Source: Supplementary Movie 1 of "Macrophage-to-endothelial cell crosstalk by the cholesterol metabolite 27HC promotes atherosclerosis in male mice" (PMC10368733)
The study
The authors work with male apoE-/- mice, a hypercholesterolemia model. They delete the enzyme cyp27a1, which converts cholesterol to 27-hydroxycholesterol (27HC), from macrophages, and test whether this affects the vessel wall and the behaviour of leukocytes in vessels.

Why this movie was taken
It is the control of a pair. The mouse is apoE-/- cyp27a1 fl/fl (floxed, no Cre, so the enzyme is intact); the partner movie shows a mouse lacking cyp27a1 in macrophages. A 4-week-old male was injected with rhodamine-6G (100 µl, 0.05% w/v) to label leukocytes. Under anaesthesia the mesentery was exposed on a clear dish and its microvasculature was filmed live (intravital microscopy, 400x). Single panel; the fluorescence is displayed in green. No clock or scale bar is seen in the frames supplied; frame interval and scale are not given.

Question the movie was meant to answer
How do labelled leukocytes move along, roll on or adhere to the vessel wall in a control mouse, and how fast, for comparison with the mouse lacking macrophage cyp27a1?

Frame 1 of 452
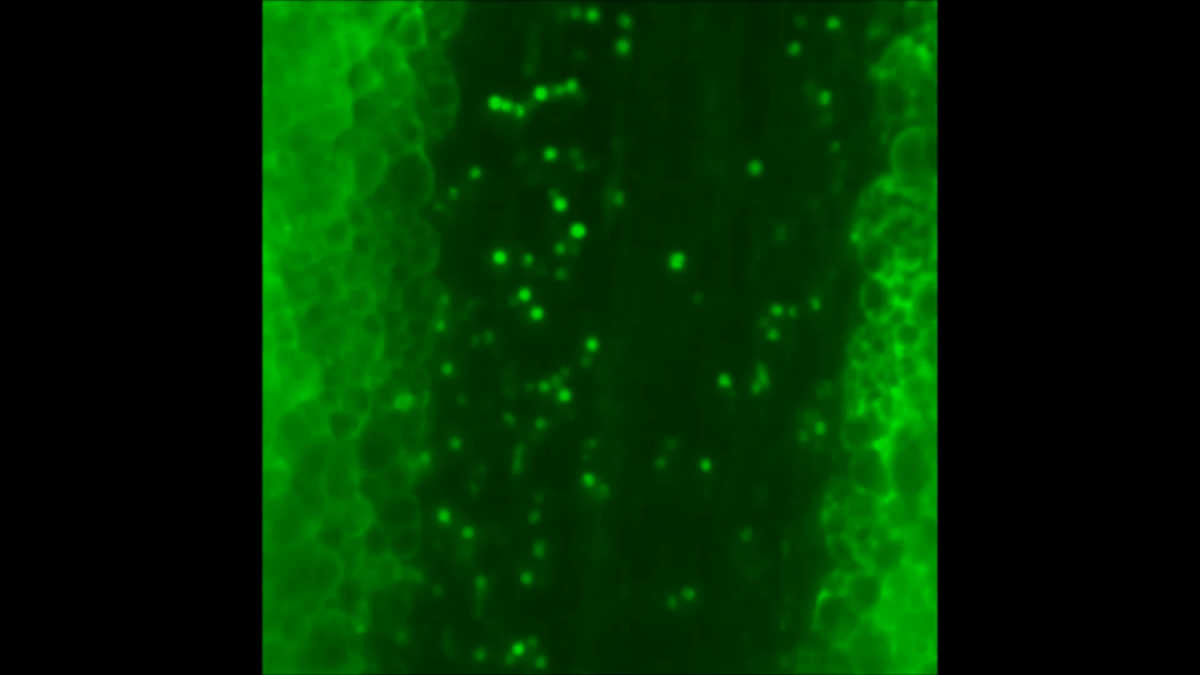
A wide mesenteric vessel, probably a venule, runs between two banks of fat, where adipocytes appear as packed rounded cells with stained rims around dark lipid-filled interiors. Rhodamine-6G accumulates in mitochondria, so leukocytes stand out in the lumen, while erythrocytes, which lack mitochondria, leave the blood dark. Platelets can also take up the dye, so some of the smallest, faintest dots may not be leukocytes.

In venules generally, selectins on the endothelium catch passing leukocytes and form short-lived bonds that let them roll; chemokine signals then activate integrins, which bind ICAM-1 and VCAM-1 and can arrest them. Work elsewhere suggests that 27HC can promote leukocyte–endothelial adhesion. This hypercholesterolemic mouse keeps cyp27a1 and so sets the baseline against which loss of the macrophage enzyme will be judged.

Many leukocytes are already present, unevenly spread: more lie toward one side of the lumen, a smaller group lies near the opposite wall, and few occupy the middle. Most are round and compact rather than smeared, which suggests slow movement or arrest at the vessel wall, and several sit in a short chain. Faint streaks along the vessel axis may be faster cells in the stream. One frame cannot separate rolling from firm adhesion; that needs displacement over time.

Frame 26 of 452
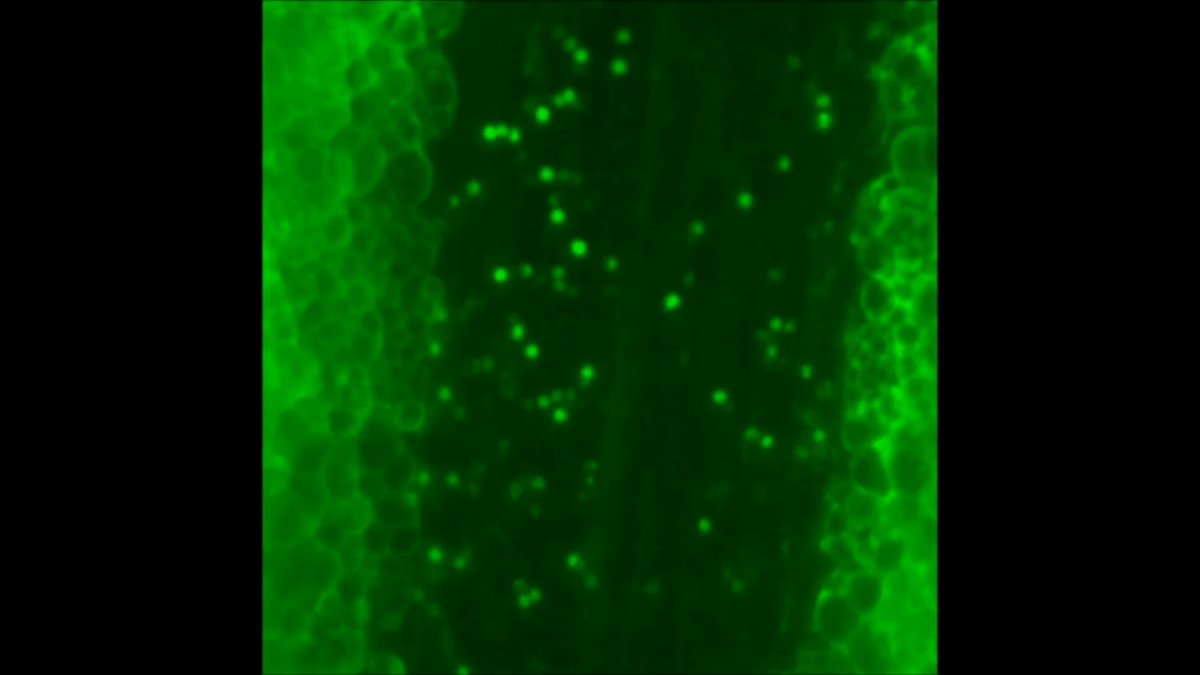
Most of the labelled leukocytes are rolling slowly on the endothelium rather than firmly stuck, which settles the earlier doubt for this stretch. Nearly all of those that can be followed shift the same way along the vessel while the flanking adipocytes hold still, so this is movement with the blood and not tissue drift. Many advance only one or two cell diameters, and the short chain travels largely together; the slowest I can follow still advance about half a diameter.

The rolling is uneven. Several leukocytes creep, then lunge forward and slow again, smearing briefly as they do so, including cells near the middle of the field. In neutrophils rolling on P-selectin in a flow chamber, each rear tether that breaks lets the cell jump forward a little [PMC4928115]; failure of several tethers before new ones form is probably the cause of the larger lunges here. A few cells become visible near mid-vessel and then creep, perhaps freshly tethered, though entry into focus could look the same. Faint axial streaks suggest faster free-flowing cells. Without a frame interval or scale, actual speed cannot be given.

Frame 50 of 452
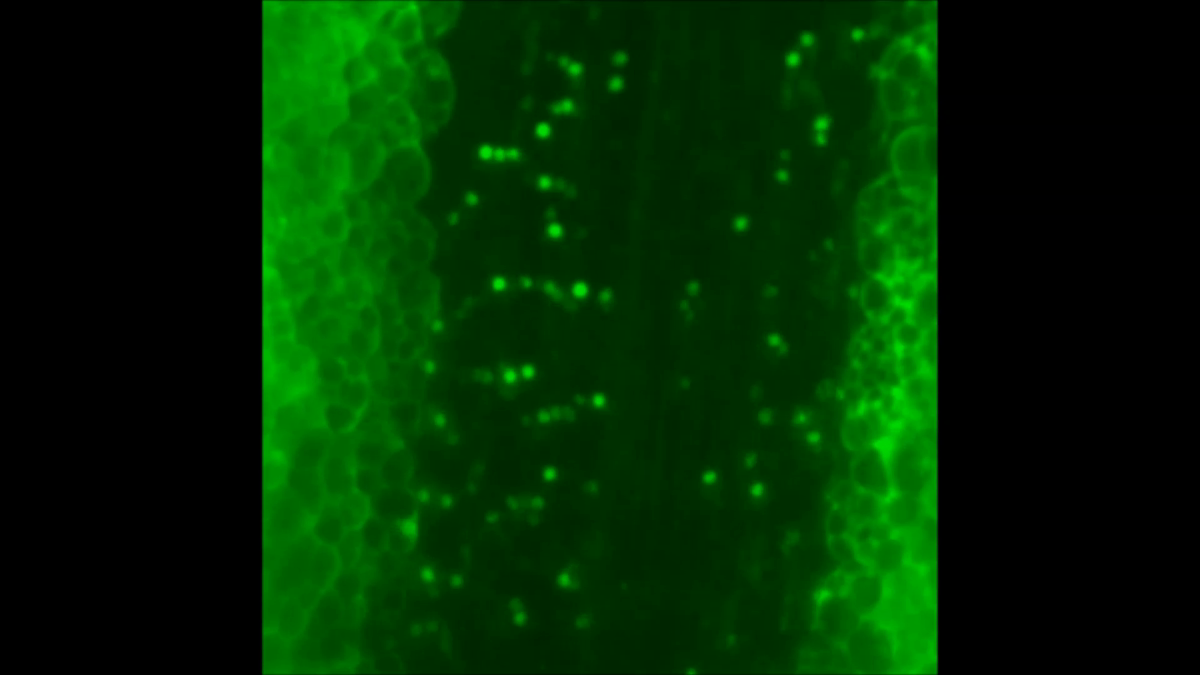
The leukocytes keep rolling, and this stretch shows their bonds to the endothelium failing and re-forming. A leukocyte near mid-vessel slides a little, then leaves its place between frames 34 and 38, with a faint streak downstream, so it probably returned to the flow. Its upstream neighbour creeps until frame 38, smears as it lunges, and is compact again by frame 50: it slipped and was held again beside a dimmer cell. Another lunges several cell diameters after frame 46.

Many leukocytes in the denser group move smoothly and slowly, and the chain of three advances together. Faster cells draw level with slower ones, forming rows across the flow. Elsewhere, disturbed flow around a rolling cell and leukocyte–leukocyte contacts can help hold neighbours; here that is a guess, and chance could suffice.

From frame 35, new leukocytes appear upstream near the opposite wall; at least one then creeps, replenishing the rolling population. Even the slowest cells I can follow still advance slightly, so firm arrest is not evident among them.

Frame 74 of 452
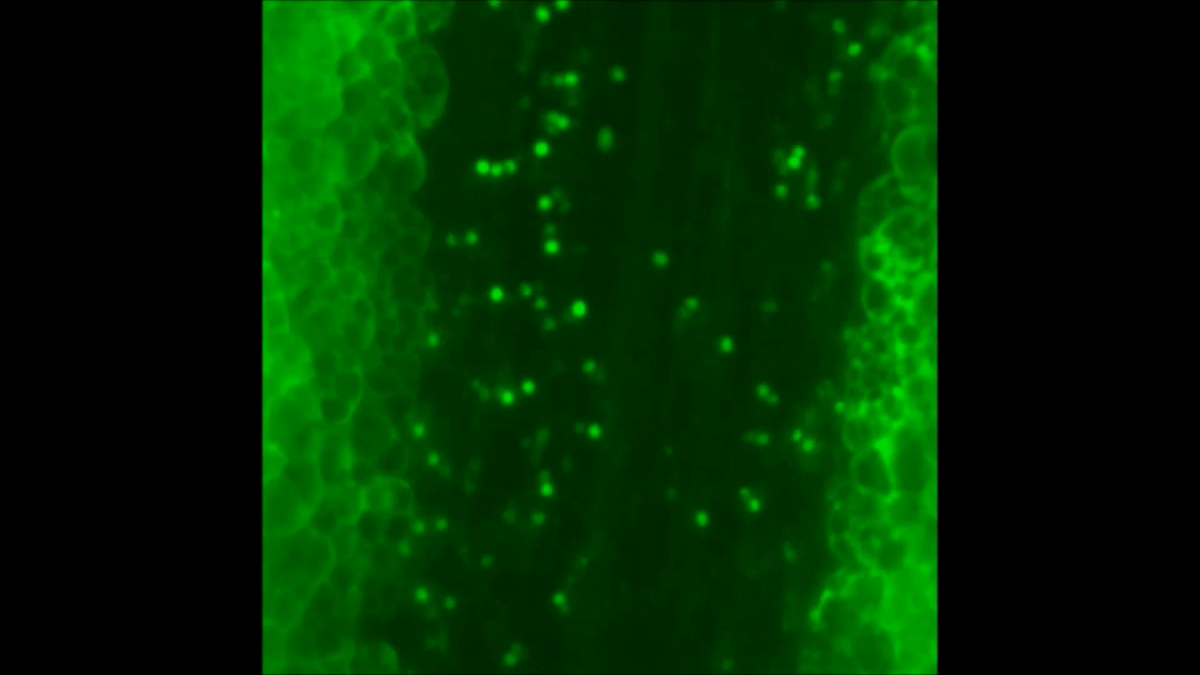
The leukocytes are still rolling, held by bonds that give way in one cell at a time. A leukocyte beyond mid-vessel creeps until frame 58, stretches slightly along the flow, and by frame 62 has jumped about six cell diameters; it then creeps again, so the endothelium probably recaptured it. Meanwhile the slowest cells advance only about one diameter in the whole interval, and I still see no firm arrest.

Near the opposite wall, two neighbouring leukocytes slip at different times and end beside each other by frame 74, while another pair separates. Neighbours in similar flow thus behave independently, probably because few bonds hold each cell and they break at random. The chain of three bends as its middle cell gets slightly ahead, so it is not a rigid unit.

A leukocyte with no visible predecessor appears mid-vessel at frame 54 and then creeps, consistent with fresh tethering. More cells enter upstream, replenishing the rolling population.

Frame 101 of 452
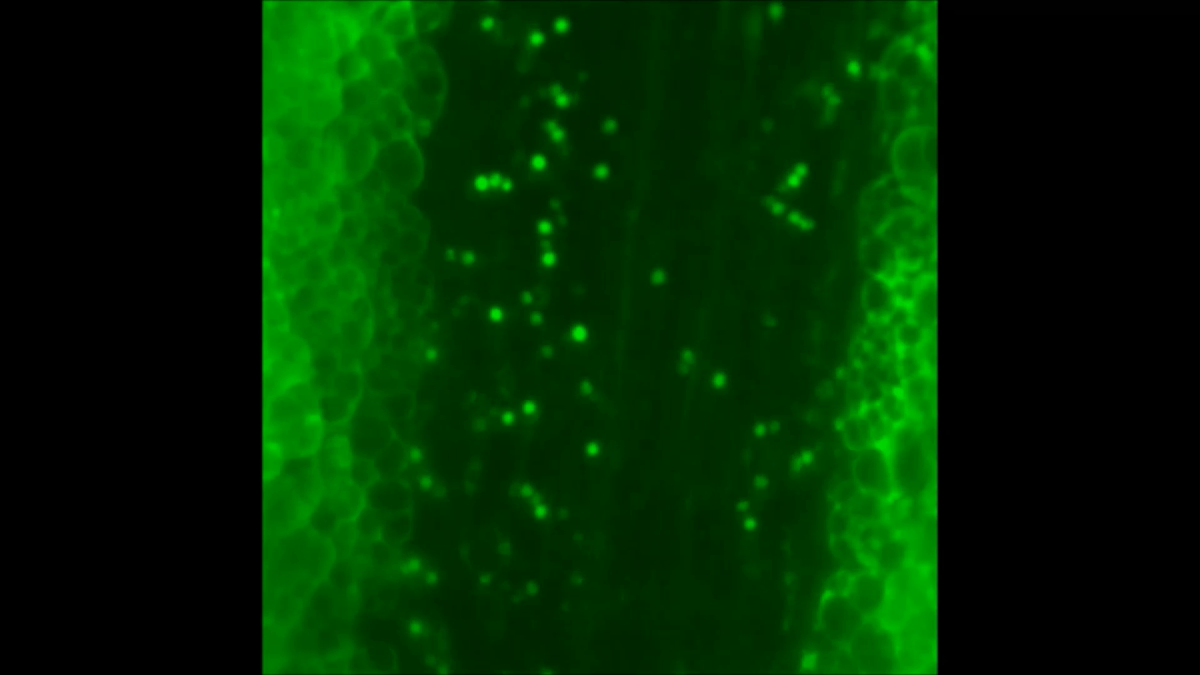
Rolling continues at much the same pace, and this interval shows both outcomes of bond failure: recapture and loss to the stream. Near the downstream end of the mid-vessel cells, one leukocyte creeps until frame 83, leaves a streak at frame 87, and by frame 92 is round again about four diameters on, so the endothelium held it again. By frame 101 it is gone, probably detached a second time.

Contact between leukocytes does not seem to lock them together. In a mid-vessel pair, the dimmer cell slips ahead around frame 92; its partner keeps creeping, then jumps after frame 97 and ends beside it. In the chain of three, the middle cell, earlier slightly ahead, now lags. Each cell probably depends mainly on its own few tethers, though the chain staying together leaves weak mutual adhesion possible.

The slowest leukocyte I can follow advances about half a diameter, still short of clear arrest, while others enter from upstream.

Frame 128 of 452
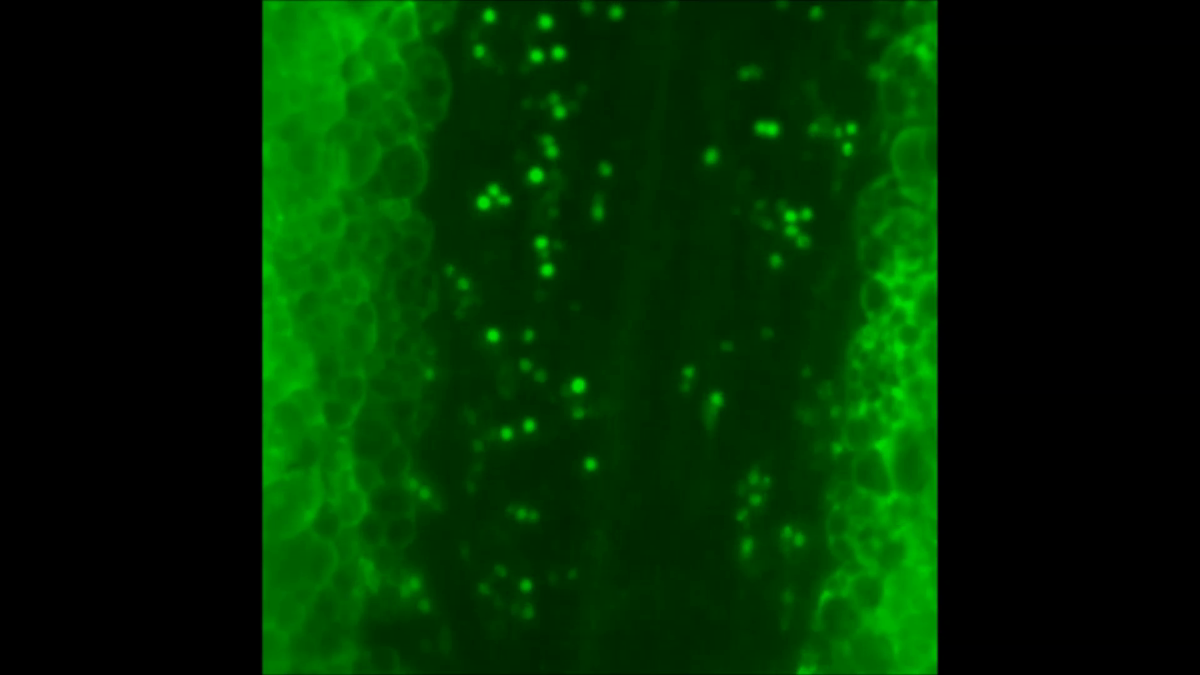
The leukocytes keep rolling, and unequal speeds are now crowding them together near the opposite wall. Two small groups there close up from frame 110 into a tight cluster of four, with more cells gathering just upstream. Local patches rich in selectin or contacts between leukocytes could favour such crowding, but cells catching up with slower ones may be enough.

Contact still does not hold cells together. On the denser side, a dim leukocyte comes up behind a brighter one by frame 110; the two creep together until the leader slips ahead, elongated along the flow, by frame 128. A bright leukocyte lunges more than two diameters around frame 105, then creeps behind a dimmer neighbour, so it was recaptured.

A lone mid-vessel leukocyte disappears between frames 115 and 119, probably released into the stream. Another appears upstream by frame 110 and then creeps, suggesting fresh capture. The chain of three folds into a triangle as its middle cell lags further. I still see no convincing firm arrest.

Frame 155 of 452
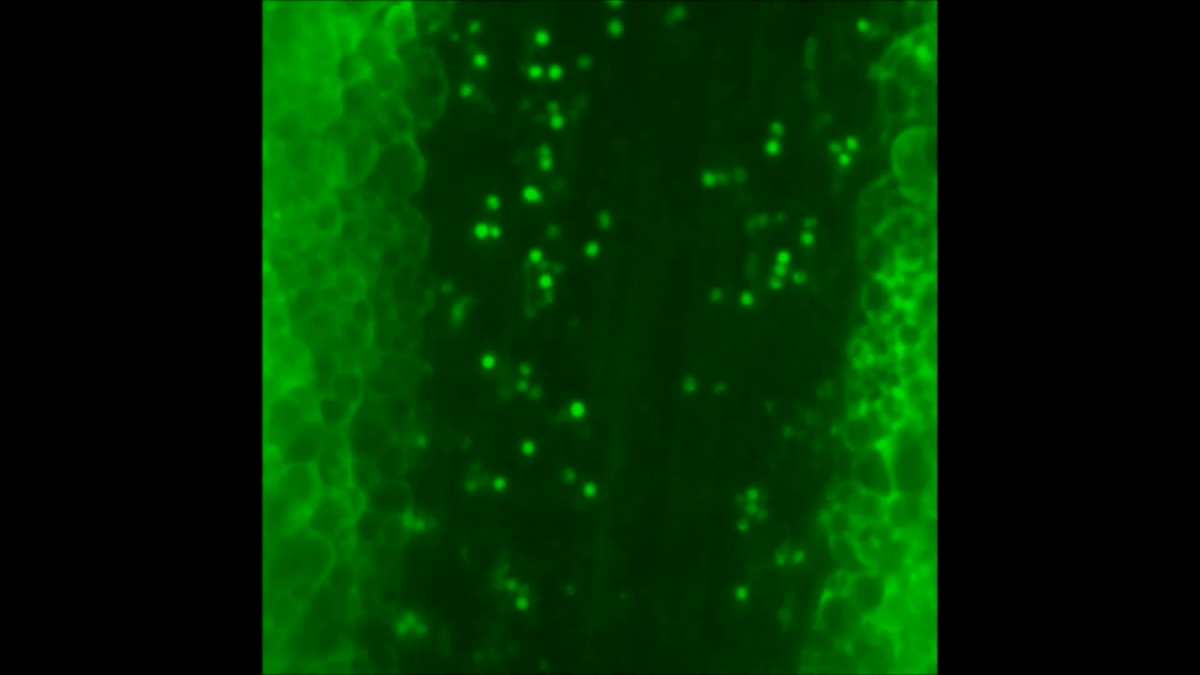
The leukocytes keep rolling, and slips of single cells take the crowd near the opposite wall apart. The cluster is tight at frame 128, but one corner cell drops about two diameters between frames 129 and 134, and a second moves ahead by frame 137. Another slips after frame 151 and by frame 155 stacks behind two others in a short file. The cells' closeness therefore does not stop a single leukocyte losing its tethers.

Just upstream, one of two touching cells vanishes between frames 137 and 141, leaving a streak. A streak passes the cluster at frame 143, and a compact leukocyte appears nine to ten diameters downstream by frame 146 and creeps, so it is probably the same cell, recaptured only after passing the crowd. Another near mid-vessel disappears between frames 141 and 146 and was probably released.

The elongated leader from the last note rounded up and resumed creeping, so it was held again; its follower lunges two diameters after frame 151, narrowing the gap. The chain of three loosens, two abreast and one trailing. The slowest bright pair still advances nearly a diameter, so firm arrest remains unseen.

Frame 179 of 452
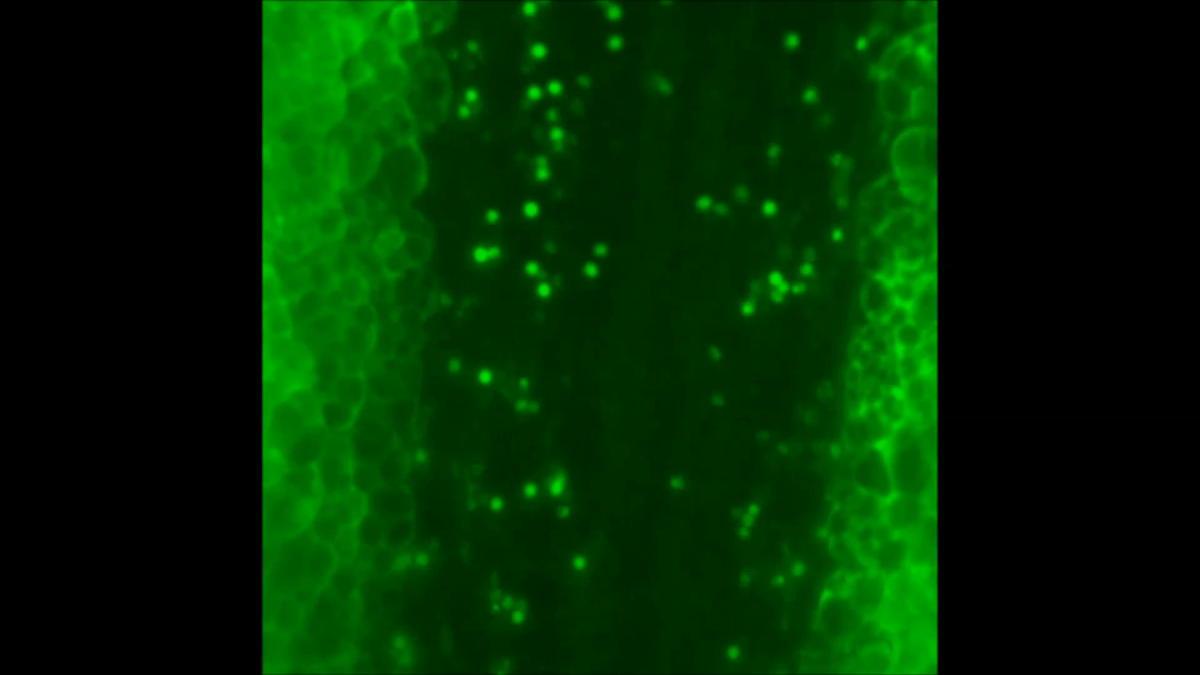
The leukocytes keep rolling, and a flurry of slips and recaptures falls mainly between frames 159 and 167. On both sides of the lumen several cells smear, then turn compact two to five diameters downstream and creep again, including one of a trio near the opposite wall and one of a pair beside it. A brief flow surge could loosen many bonds at once, but their slow neighbours do not speed up, so chance detachments remain plausible. A mid-vessel leukocyte streaks at frame 175 and probably reappears about six diameters on by frame 179.

Detachment can also be gradual: one bright leukocyte accelerates steadily from frame 163 and lengthens along its path, perhaps as its tethers fail in turn, though motion blur adds to the stretch.

Capture is clearer upstream, where a streak at frame 155 is followed by a compact, creeping leukocyte from frame 159. The slowest cells still advance about half a diameter, so firm arrest remains unseen.

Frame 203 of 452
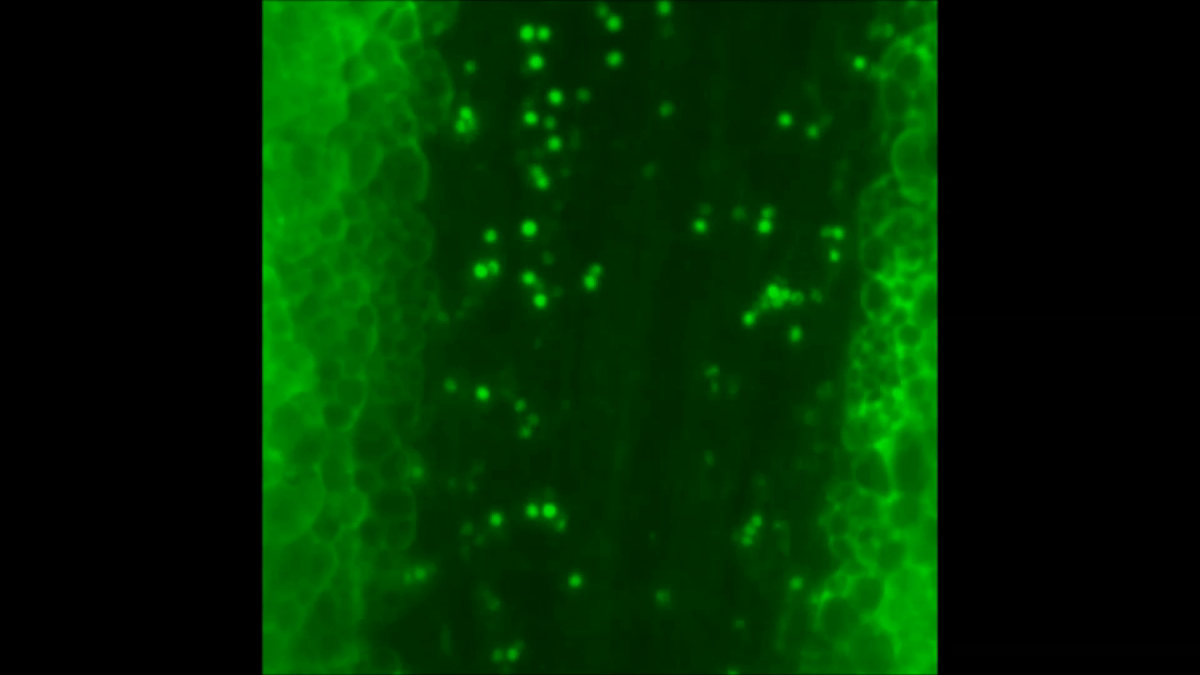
The leukocytes keep rolling, and the last interval's gradually lengthening cell has been held again: it is compact beside a neighbour by frame 183, then creeps with it. Its smear was therefore a passing slip, not release.

Near the opposite wall, one cell at the cluster's edge smears at frame 195 and is about four diameters downstream by frame 203, while the core barely changes. Upstream, another leukocyte streaks at frame 199 and is compact again by frame 203. A dim mid-vessel cell fades from its place by frame 199 as one appears about five diameters downstream, probably the same cell recaptured. These slips are close in time, but neighbours keep creeping, so local bond failure remains more likely than a general flow surge.

Even among leukocytes that roll without lunging, advance ranges from about half to one and a half diameters, probably reflecting different numbers of tethers or local selectin density. New cells enter upstream; firm arrest is still not evident.

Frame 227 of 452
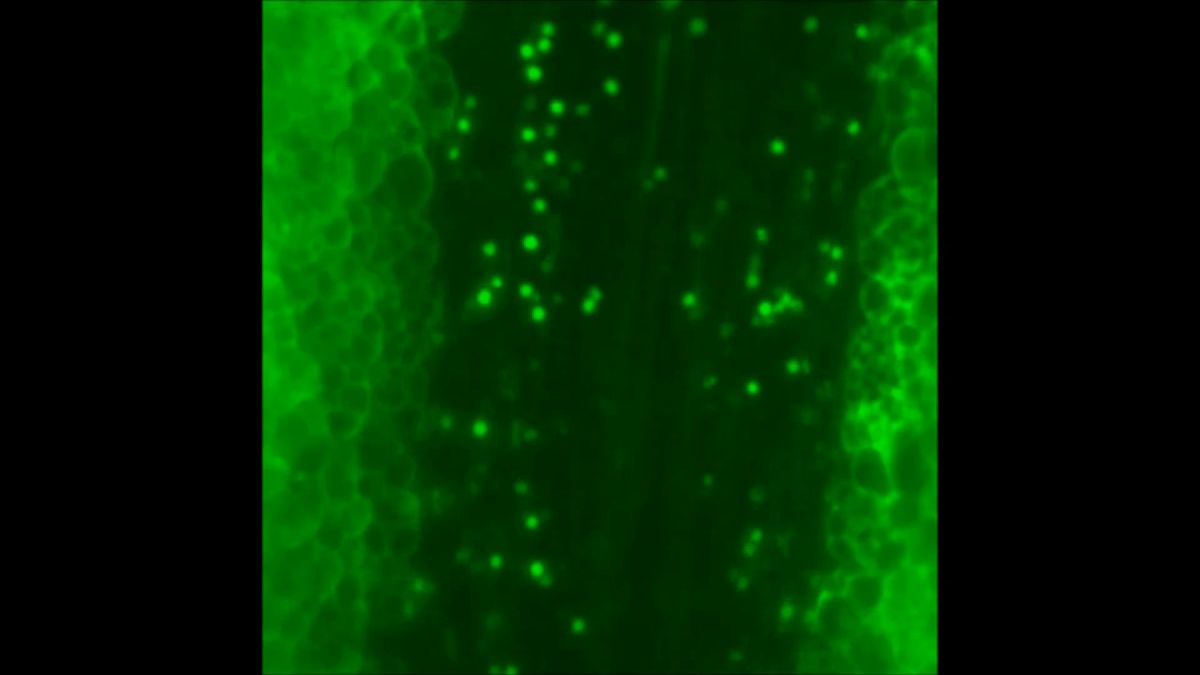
The leukocytes keep rolling, and two ways of slipping are now distinct. Near mid-vessel, one cell smears at frame 211, is compact about three diameters on by frame 215, and then creeps beside a dimmer cell: an abrupt slip and recapture. Another does the same between frames 215 and 223. By contrast, a leukocyte at the downstream edge of the cluster near the opposite wall leaves it step by step from frame 211 and lengthens by frame 223, as if its tethers fail in turn. It is round again by frame 227, but recapture is unconfirmed. A bright leukocyte upstream of the cluster also speeds up from frame 218 and is smeared just behind the crowd at frame 227.

Downstream on the denser side, several neighbours slip between frames 219 and 227, including one of a bright pair and the dim cell touching it. The other bright cell advances under one diameter, so a general flow surge is unlikely; a local disturbance, a selectin-poor patch or chance could explain it.

Other leukocytes enter upstream. The slowest cells still advance, so firm arrest remains unseen.

